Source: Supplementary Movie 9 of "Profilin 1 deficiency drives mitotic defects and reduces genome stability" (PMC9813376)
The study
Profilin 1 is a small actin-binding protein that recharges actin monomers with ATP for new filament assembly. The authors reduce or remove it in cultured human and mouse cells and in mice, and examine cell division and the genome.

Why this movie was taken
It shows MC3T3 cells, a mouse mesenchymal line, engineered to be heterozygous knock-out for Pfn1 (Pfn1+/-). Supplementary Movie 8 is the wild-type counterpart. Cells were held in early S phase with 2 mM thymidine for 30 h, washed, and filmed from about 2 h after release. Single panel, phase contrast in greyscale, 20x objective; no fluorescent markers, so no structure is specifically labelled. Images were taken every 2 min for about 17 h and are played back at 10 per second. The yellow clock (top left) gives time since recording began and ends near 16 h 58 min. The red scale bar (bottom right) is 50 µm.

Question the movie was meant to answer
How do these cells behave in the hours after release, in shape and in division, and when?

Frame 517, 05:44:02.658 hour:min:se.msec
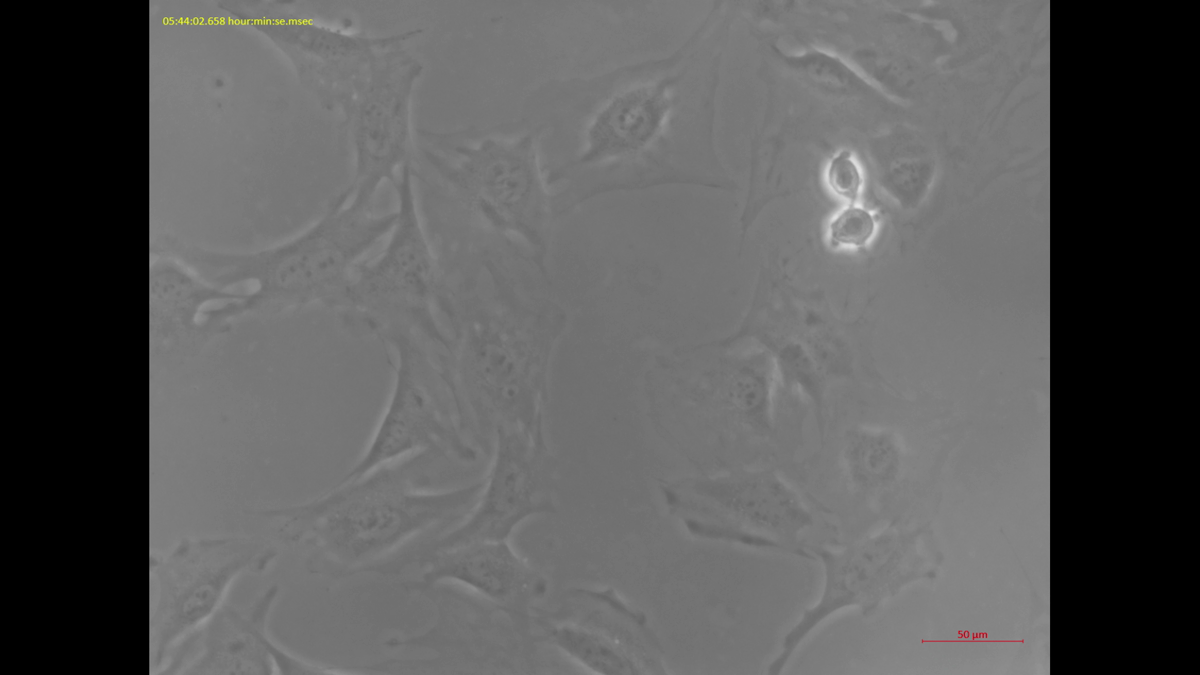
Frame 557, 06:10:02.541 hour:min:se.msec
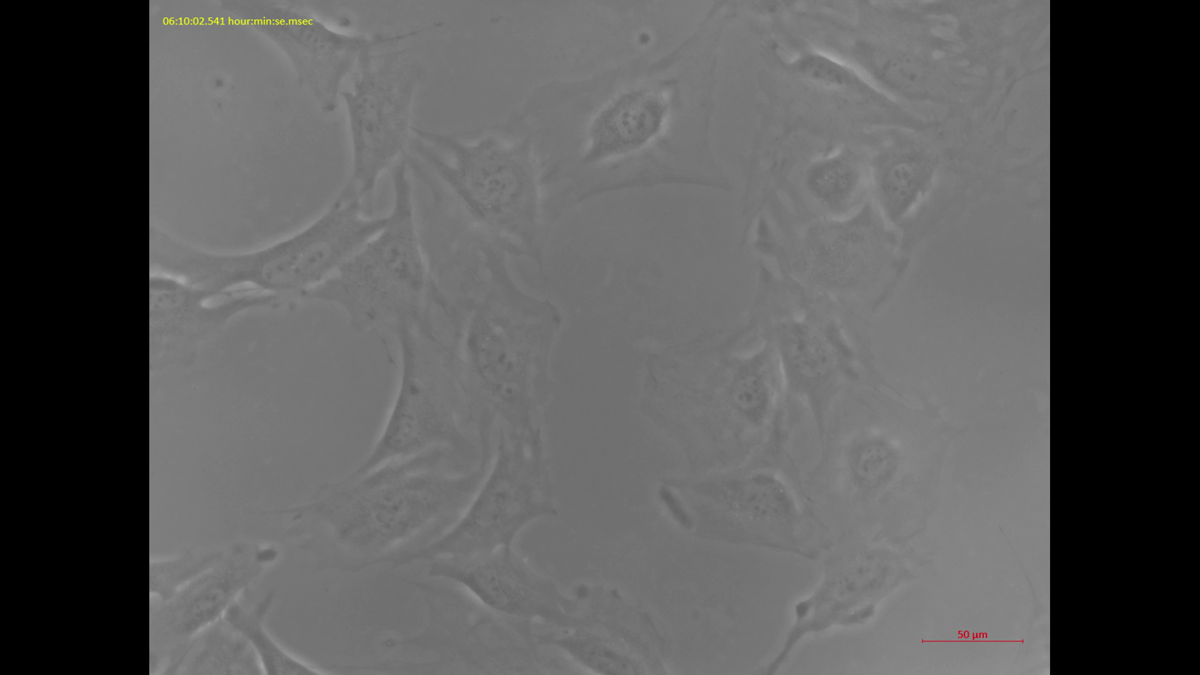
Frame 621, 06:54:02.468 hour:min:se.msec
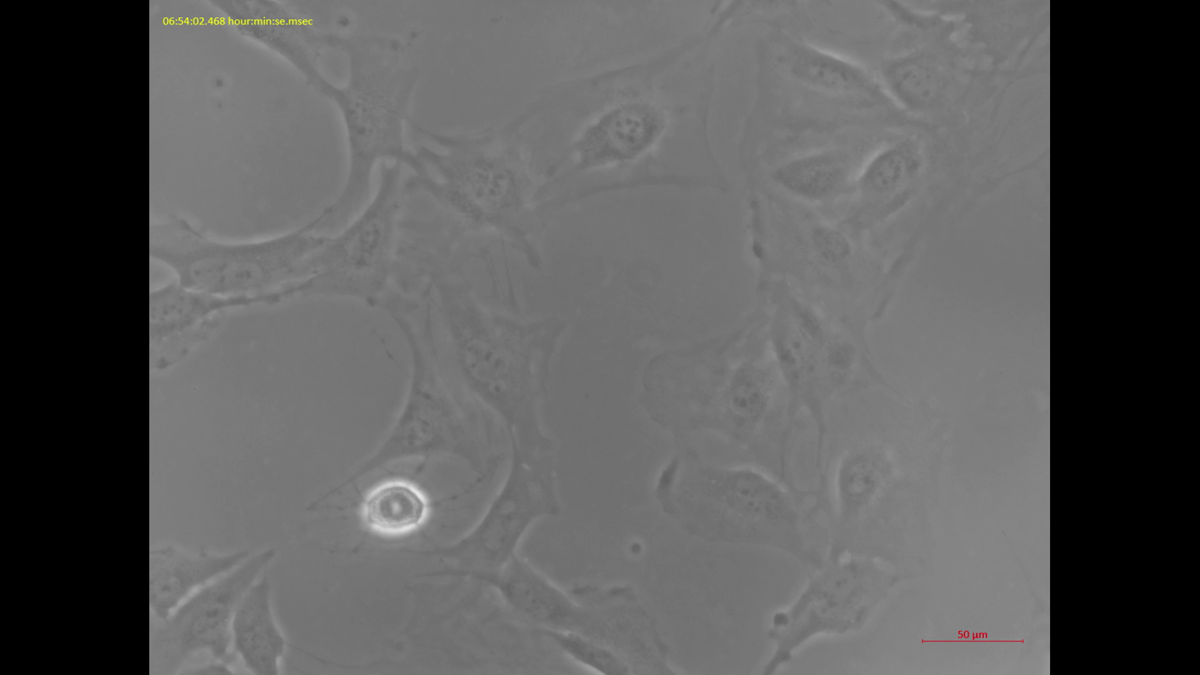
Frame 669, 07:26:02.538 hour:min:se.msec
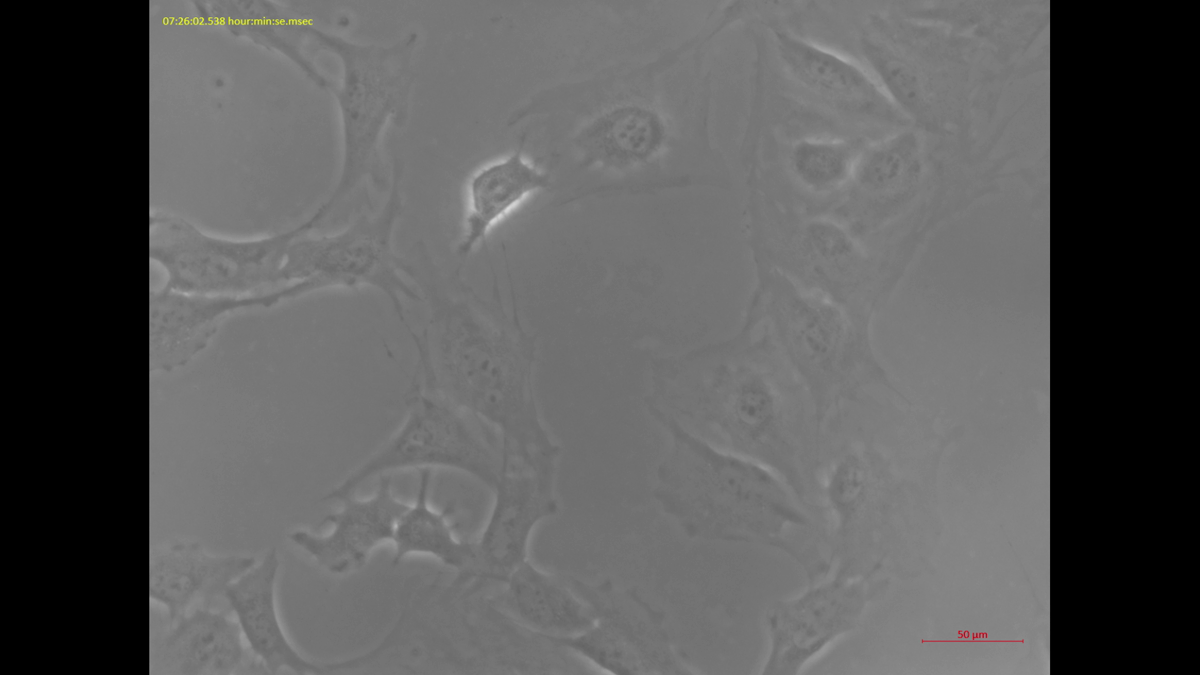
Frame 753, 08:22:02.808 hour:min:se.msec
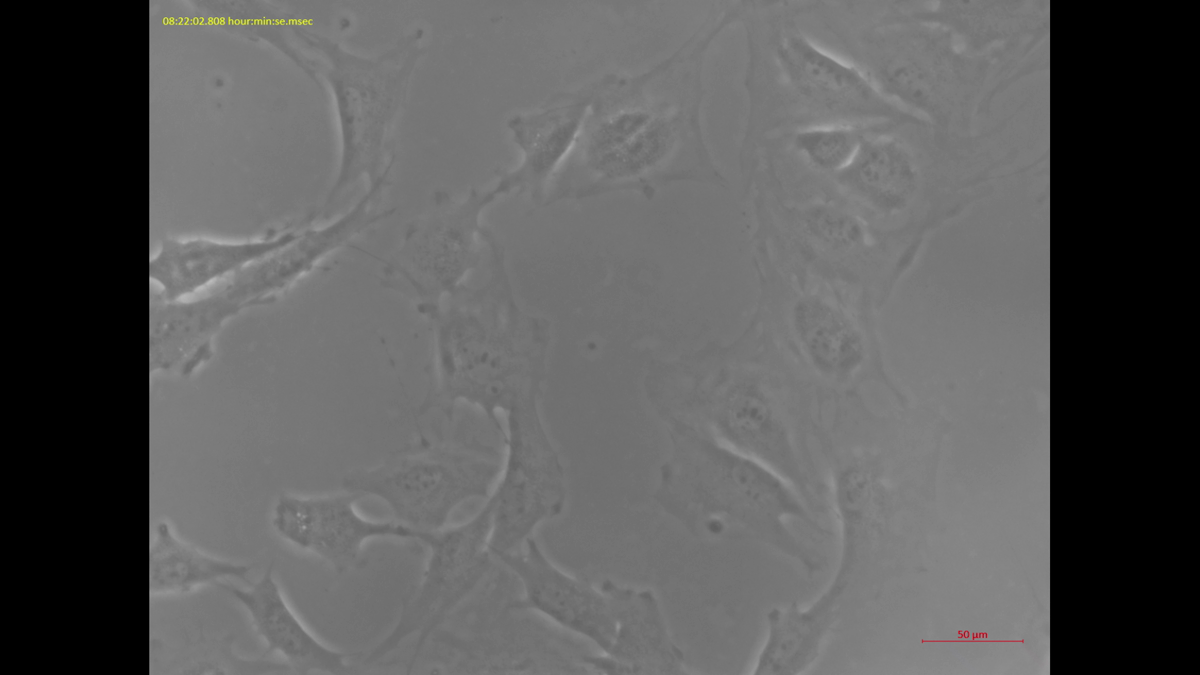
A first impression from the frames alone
Chromosomes align while the cell is still angular and anchored; rounding comes only at anaphase or not at all. Seen: bars that are almost certainly metaphase plates lie in triangular, star-shaped or teardrop cells in six of seven fully visible divisions (5 h 30 min, 6 h 44 min, 7 h 34 min, 8 h 36 min, 13 h 32 min and 13 h 50 min). Several of these cells become nearly spherical only as the plate splits. Known: most adherent mammalian cells round during prophase and prometaphase, and roundness gives the spindle room. Inference: with one Pfn1 copy, chromosome alignment may run ahead of cortical tension or adhesion release. Strong adhesion in a mesenchymal line could give the same order. The limited wild-type viewing in the notes also included a cell that stayed angular for about 12 min, so a genotype link is open.

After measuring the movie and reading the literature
Chromosomes line up before cells finish rounding
In one movie of mouse cells missing one copy of the profilin gene, six of eight cells followed through division had a bar of lined-up chromosomes while still angular and tethered, something the source paper already describes as incomplete rounding at metaphase and which may also occur in normal cells.

Most animal cells round up early in mitosis, before their chromosomes line up. The first reader saw the opposite order in Pfn1+/- MC3T3 cells. In six of eight divisions that can be followed to splitting, a dark bar that later becomes two daughter masses lies in a triangular, star-shaped, teardrop or otherwise angular cell, for about 8-14 min. The other two cells are round before splitting but have no readable edge-on bar, so readable bars may favour flat cells. The kept frames contain no splices or repeats.

A halo contour puts rough numbers on this. Visibly round cells reach 0.94-0.98. The triangular cell falls from 0.79 to 0.73 while its bar is present; the third cell stays at 0.77-0.80 for 8 min. The title is too strong: two of the six round in the last 2-6 min before the visible split, while two never do. The contour also has limits: it failed on early frames of two cells and scores blunt polygons as high as 0.94, so the angular calls rest mainly on the images.

The test needed for a genotype link, the same lags in wild-type MC3T3, could not be run. The control decoded only to 4:10, before its division peak. What is visible counts against specificity: one wild-type cell has a faint bar-like band while angular, another is angular for about 12 min, and a wild-type RPE1 cell is tethered and lemon-shaped with stripes until it splits. In the paper's MC3T3 stills the wild-type cell is angular 6 min into mitosis, whereas the mutant example is fairly round.

The phenomenon is already in the source paper. Knock-out RPE1 cells are said to release adhesions only partly and to have irregular metaphase shapes. Fig. 3f-g shows this with reduced cortical actin, Supplementary Fig. 3c shows defective rounding, and Supplementary Fig. 6b shows a labelled cell 'starting metaphase without completely rounding up', then rounder just before separation. Supplementary Fig. 7, which covers this experiment, plots success and duration, not shape. What remains new is per-cell timing in six unlabelled cells.

A mechanism is plausible but untested here. Formin-Profilin 1 binding is regulated to set metaphase tension (PMC6395754), and rounding depends on adhesion release (PMC7423972). No tension, adhesion or chromatin label was measured in this movie. Conclusion: a real order of events in six cells, reported in substance before, with genotype and cause undetermined.

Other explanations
1. Ordinary behaviour of a spread mesenchymal line, independent of genotype. For: a wild-type MC3T3 cell with a bar-like band while angular, another angular for about 12 min, Supplementary Fig. 7d. Against: genotype effects on actin and shape in RPE1. About 0.5 as the whole cause; not separable with the available control.
2. Readability bias: edge-on plates are easier to see in flat cells. For: the two divisions without a readable bar are the ones that round early. About 0.5 that it inflates the fraction; it cannot create the six cases.
3. Bars are not metaphase plates. For: no label; c7 shows more than one stripe; the wild-type band is faint; Methods describe z-stacks. Against: in all six mutant cases the bar gives way to two masses and a furrow. About 0.05 for the six; higher for the wild-type band.
4. Contour or halo artefact. For: failures in c2 and c4 and insensitivity to blunt polygons. Against: shape is plain by eye. About 0.05.
5. Thymidine arrest enlarging and flattening cells. Shared with wild type; not testable here.

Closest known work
Nearest: PMC9813376 (source, opened, passages and figures). Same phenomenon, mainly in RPE1, including one labelled live cell with the same order. Left as new: only the per-cell timing in six unlabelled MC3T3 cells, without a usable control.
PMC6395754 (opened, passages): Cdk1 phosphorylates DIAPH1 and blocks Profilin 1 binding to hold metaphase tension; not Pfn1 dosage or late rounding in spread cells.
PMC7423972 (review, opened, passages): rounding normally starts in prophase with a spherical metaphase; residual adhesions persist; confinement disturbs spindles.
Abstract only: PMC3763371 (Ect2 drives rounding in prophase), PMC9106588 (blocking kindlin degradation prevents rounding), PMC7614879 (Ras alters mitotic cell-substrate interaction and respreading), PMC3248423 (MC3T3 spindle orientation under shear).

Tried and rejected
Watershed outlines locked on to the plate rather than the cell edge and were discarded. The halo-ridge contour recovers round cells but failed or was loose in early c2 and c4 frames and scores blunt polygons high. Re-opening Movie 8 gave the same truncation. Halo tracking in wild-type RPE1 and MEF caught many edges and floating cells, so it only located cells to view; the first MEF threshold found nothing and is not counted as a negative. Two of three RPE1 close-ups were off-centre. Rejected: 'only at anaphase' as a general rule.

